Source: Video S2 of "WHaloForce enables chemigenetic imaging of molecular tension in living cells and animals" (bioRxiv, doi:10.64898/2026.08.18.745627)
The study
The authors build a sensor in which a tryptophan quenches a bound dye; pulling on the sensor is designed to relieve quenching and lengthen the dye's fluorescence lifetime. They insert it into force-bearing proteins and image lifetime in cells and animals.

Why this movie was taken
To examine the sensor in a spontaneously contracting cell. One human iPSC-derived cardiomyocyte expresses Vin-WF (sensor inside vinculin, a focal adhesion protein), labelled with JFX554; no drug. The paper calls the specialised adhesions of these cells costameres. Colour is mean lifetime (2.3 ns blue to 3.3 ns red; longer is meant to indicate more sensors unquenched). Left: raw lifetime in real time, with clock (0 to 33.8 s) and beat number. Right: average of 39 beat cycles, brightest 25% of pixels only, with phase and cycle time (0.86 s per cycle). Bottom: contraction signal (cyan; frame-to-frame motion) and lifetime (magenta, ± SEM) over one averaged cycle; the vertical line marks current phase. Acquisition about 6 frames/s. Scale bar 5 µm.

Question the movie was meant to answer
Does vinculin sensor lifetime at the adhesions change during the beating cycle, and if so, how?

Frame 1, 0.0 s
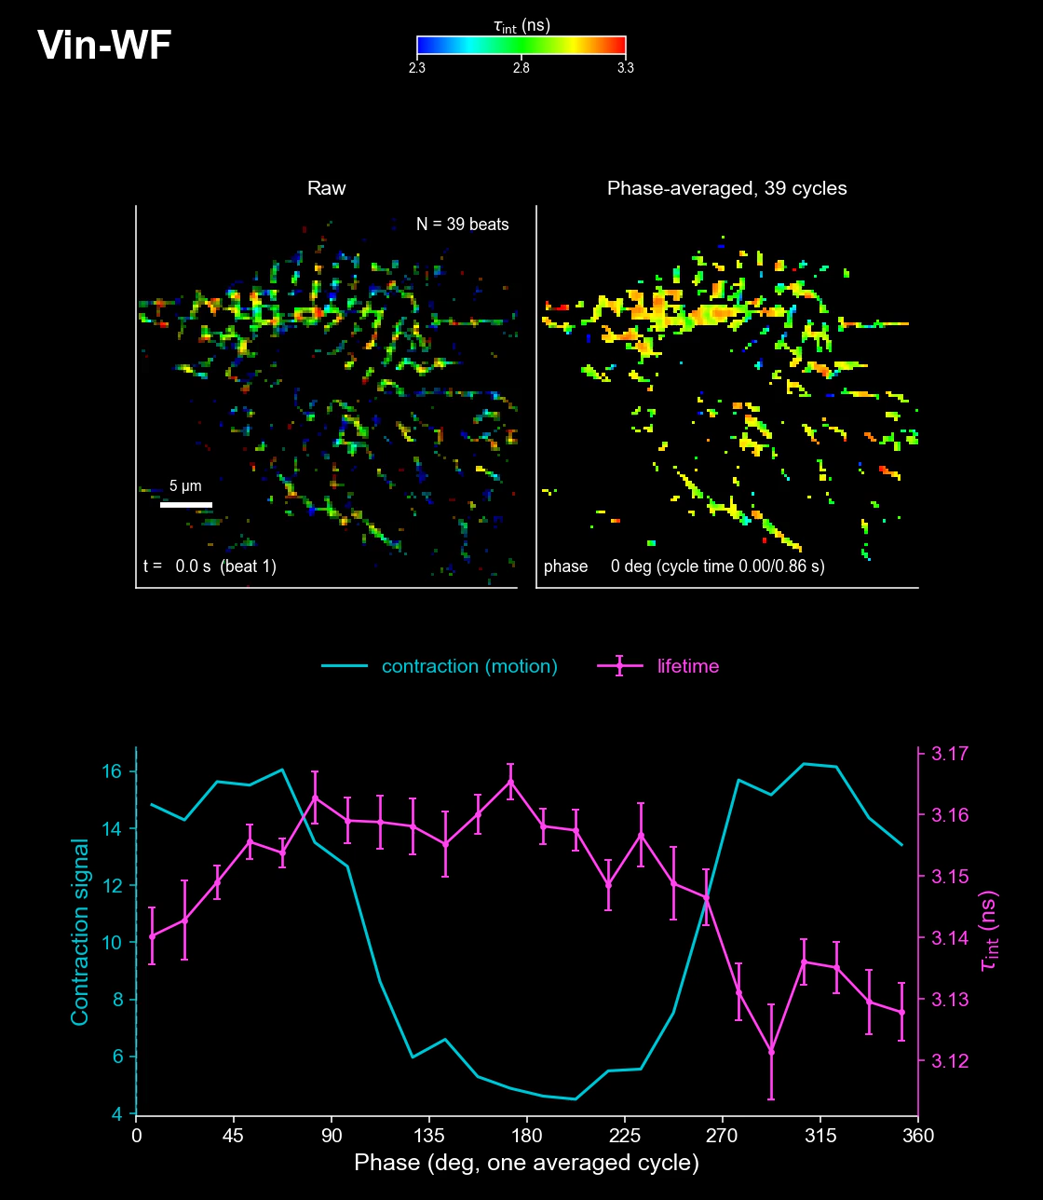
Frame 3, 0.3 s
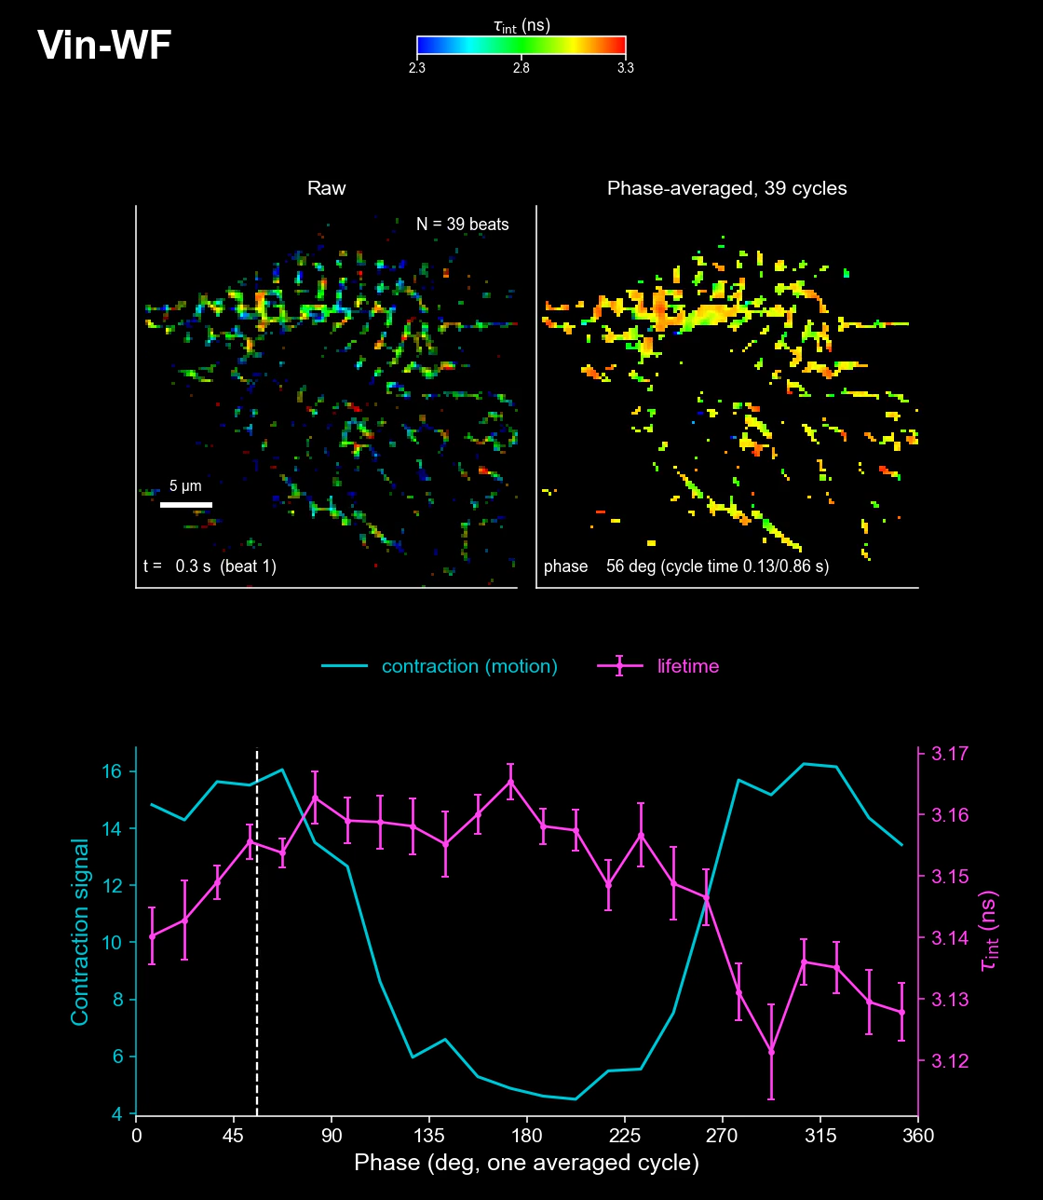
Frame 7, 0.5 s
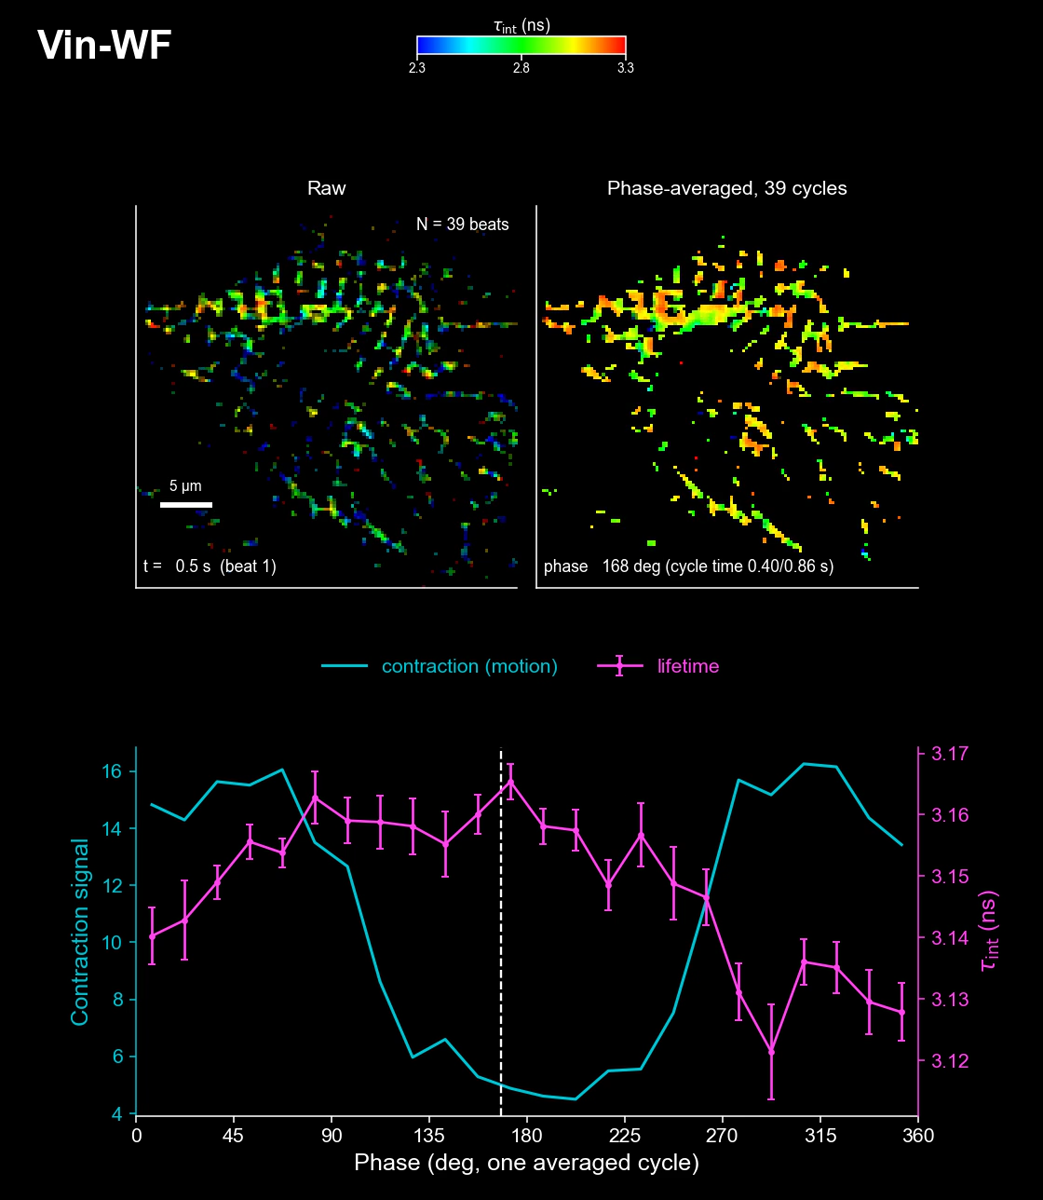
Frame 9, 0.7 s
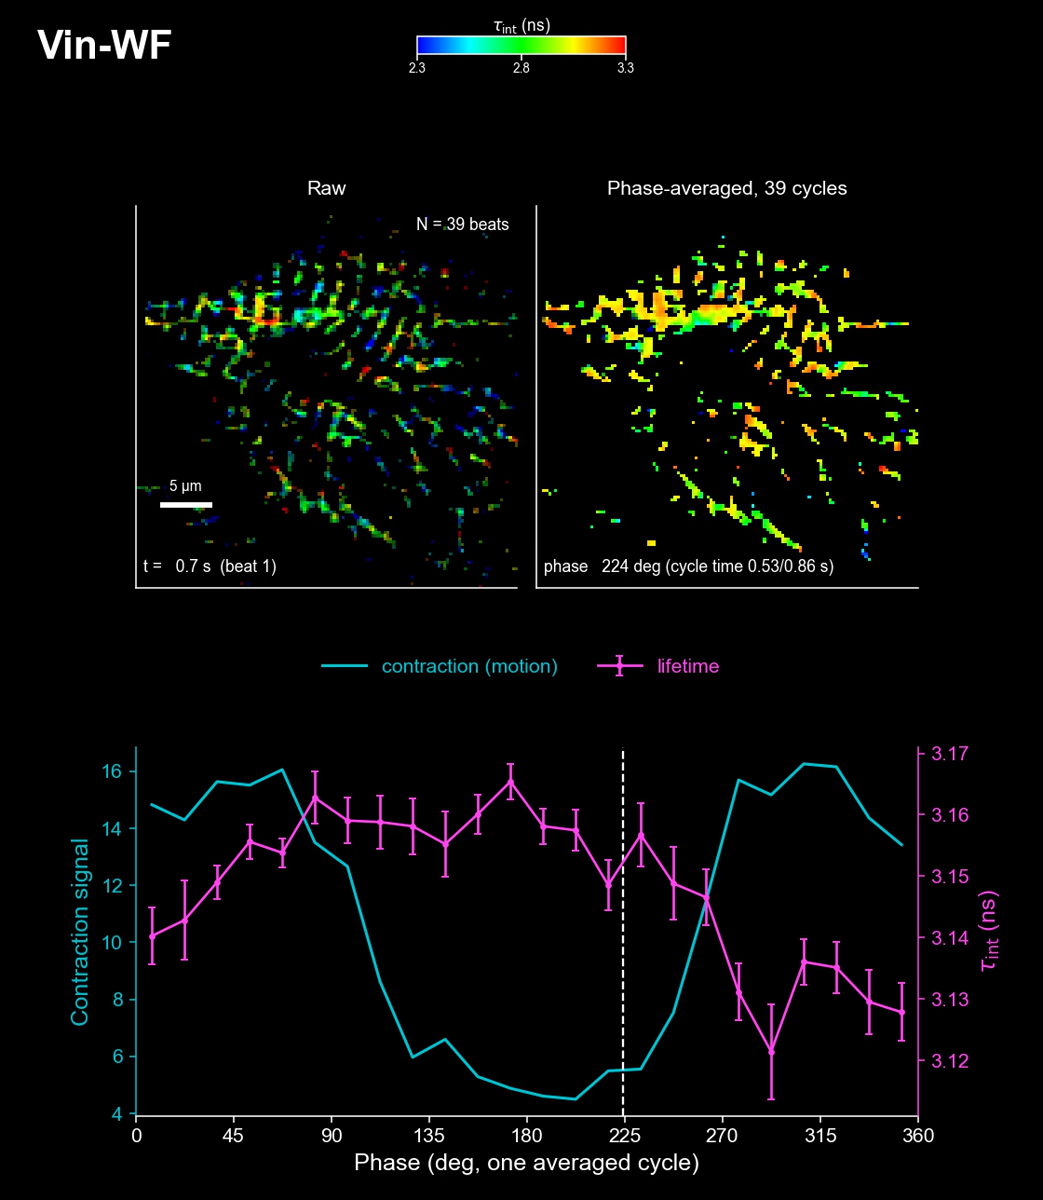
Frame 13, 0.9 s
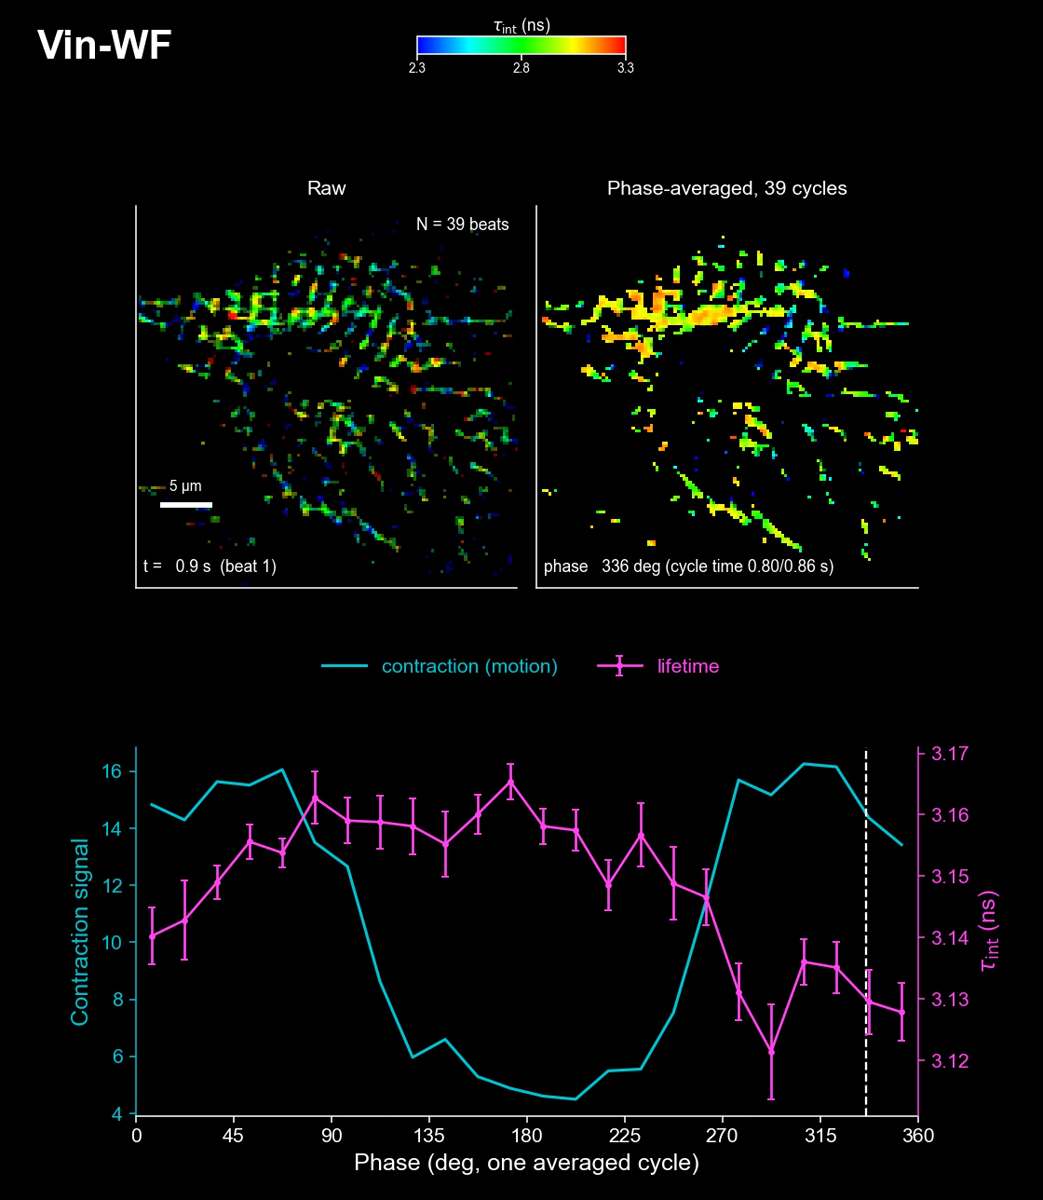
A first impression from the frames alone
Every tracked adhesion group moves the same way in each beat, with no visible counter-moving side. Seen: in each excursion followed (e.g. 0.7, 6.8, 17.9, 29.0, 33.4 s) all groups, including the tip itself, move toward the tapered end (about 0.5-0.6 µm at the tip and ladder, 1 µm or more at the centre and right) and then return. Known: an isolated cell contracting on an elastic substrate has roughly balanced tractions, so its opposite ends should be drawn inward toward each other. Inference: the visible field is not mechanically closed. The tip reaches the panel border, so the cell may extend beyond it, or a neighbour or a shared yielding substrate may pull it as a whole, with its own shortening adding the gradient. Much of the movement could then be imposed from outside, and 'contraction' on the curve would not be this cell's own force. If so, a shorter lifetime during the pull would not need to mean that vinculin unloads as its own myofibrils shorten.

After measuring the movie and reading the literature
Beating heart cell shifts mostly one way
In all 39 beats of one filmed heart cell, the tracked adhesions slid toward its tapered end, the half near that end shortening while the far half was mostly carried along; the picture cuts the cell off on both sides, so the missing opposite motion may simply lie out of view.

What cannot be tested comes first: the movie has no traction, calcium, membrane or wider field, so whose force moves these adhesions is inferred. All counts below are from one cell.

A cell that balances its own forces should draw its ends together. The first reader saw every adhesion move toward the tapered end and proposed outside pulling. The axial motion is real: in 39 of 39 beats all 13 main groups moved that way, by 0.2 µm (tip), 0.5 µm (ladder) and 1.0-1.3 µm (centre, right and lower streak). The method finds opposing sides in Video S3, which contracts centripetally, so it can detect counter-motion. The one-way pattern did not repeat there.

'No counter-moving side' is too strong. In 39 of 39 beats the top moved down as the lower right moved up. The tip moved mainly sideways, and separate lower-left streaks did not join the leftward motion. Bright structure meets both left and right panel edges, so an open pattern is expected from cropping alone.

A pull through the tip is disfavoured. The tip moved less than the median group in 39 of 39 beats, and the left half shortens by 7.3% (4.2-10.7) while the right half lengthens by 2.1% (0.6-3.5). These signs held in 18 of 18 and 17 of 18 overlapping re-analyses. No delay runs along the axis; a top-to-bottom lag in both cells probably reflects line scanning. The best reading, about 65%, is off-centre shortening with the far half carried along. A push or bodily shift from outside remains possible (about 22%). A coverslip-bottom chamber makes a yielding substrate unlikely.

The narrower warning survives. The paper's contraction trace is frame difference, which cannot separate shortening from drag. In the fixed-mask map the lifetime dip was absent where adhesions moved 0.3-0.5 µm and largest at 1.4-2.0 µm, though not graded between 0.5 and 1.1 µm. This fits drag, but also adhesions leaving the mask. Per-frame pixels showed no overall dip (+0.007 ns); that measure is biased at low counts. The cpH cell moved a third as far (0.33 versus 1.04 µm), so it is not motion-matched. At matched displacement cpH changed less, which favours a sensor response unless cpH hides mixing. Unresolved.

The paper mentions rhythmic displacement but not direction, and Fig. 2h-k maps no vectors. Separating active convergence from passive drag is already published (PMC5583397). What is left is one example at adhesion scale. Beads, calcium or a wider field would decide it.

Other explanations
A. Pull through the tapered tip. For: common leftward direction, cut edge. Against: tip moves least in 39 of 39 beats, left half shortens, no axial delay. About 5%.
B. Bodily displacement by an unseen left part, a push from a neighbour or unseen right part, plus own shortening. For: residual axial motion of 0.2-0.5 µm at the left side; both ends cut; a push would also shorten the left half. Against: right half slightly lengthens rather than compresses axially; Methods say each field contains a single cell, though an unlabelled neighbour is not excluded. About 22%.
C. Yielding shared substrate. Against: coverslip-bottom chamber with 1:250 Matrigel coat, non-uniform motion. Coat compliance untested. About 4%.
D. Stage, focus or scan artefact. Against: non-uniform field, centripetal pattern in S3; line scan shifts timing by position but not direction. About 4%.
Lifetime dip, separate rival: adhesions moving out of the fixed mask. For: no dip where motion was 0.3-0.5 µm (3.07-3.08 ns), largest where 1.4-2.0 µm (3.04 to 2.87 ns). Against: in the same 0.5-0.8 µm bin Vin-WF fell about 0.10 ns and cpH only about 0.02 ns, although cpH may lack adhesion-cytosol contrast. Also against a simple displacement law: bins from 0.5 to 1.1 µm fell by similar amounts. Undecided.

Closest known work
Nearest: PMC5583397 (opened), optical flow in dense iPSC-cardiomyocyte cultures. Same: displacement does not locate active force, layers move passively, convergence marks active centres, and a divergent rim surrounds them on an adhesive substrate. Differs: many cells, no adhesion tracking or tension sensor. What remains new is only one example at adhesion scale within one cropped cell, alongside a tension-sensor readout.
PMC9299844 (opened): in a model on rigid surfaces stronger cells shorten while adjacent ones are stretched; here the contrast is within one visible field.
PMC3984432 (opened): single iPSC-cardiomyocytes have no main contraction axis and inhomogeneous motion; no adhesions tracked.
PMC13574337 (opened): sarcomere tug-of-war, more heterogeneous on stiff gels; smaller scale.
PMC9663467, PMC12900557, PMC11208611 (opened): costameres, alpha-actinin tension and single-cell traction; passages read do not report one-way adhesion motion.

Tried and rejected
A wave from lower right: probable line-scan delay, since S3 has the same lag. A fixed point of motion: the affine fit puts it outside the field with an unusably wide interval (-80 to -4 µm in x). Lifetime from raw per-frame pixels: it went slightly against the paper's dip (+0.007 ns overall, +0.024 ladder, +0.022 centre, -0.009 right at contraction), but is per-pixel and biased at low counts, so not used to dispute the pooled curve. Decoded fixed-mask change (about 0.09 ns) is larger than the roughly 0.04 ns pooled curve in the movie, so its absolute size is not trusted. First-pass windows over the scale bar gave false near-zero arrows and were excluded.

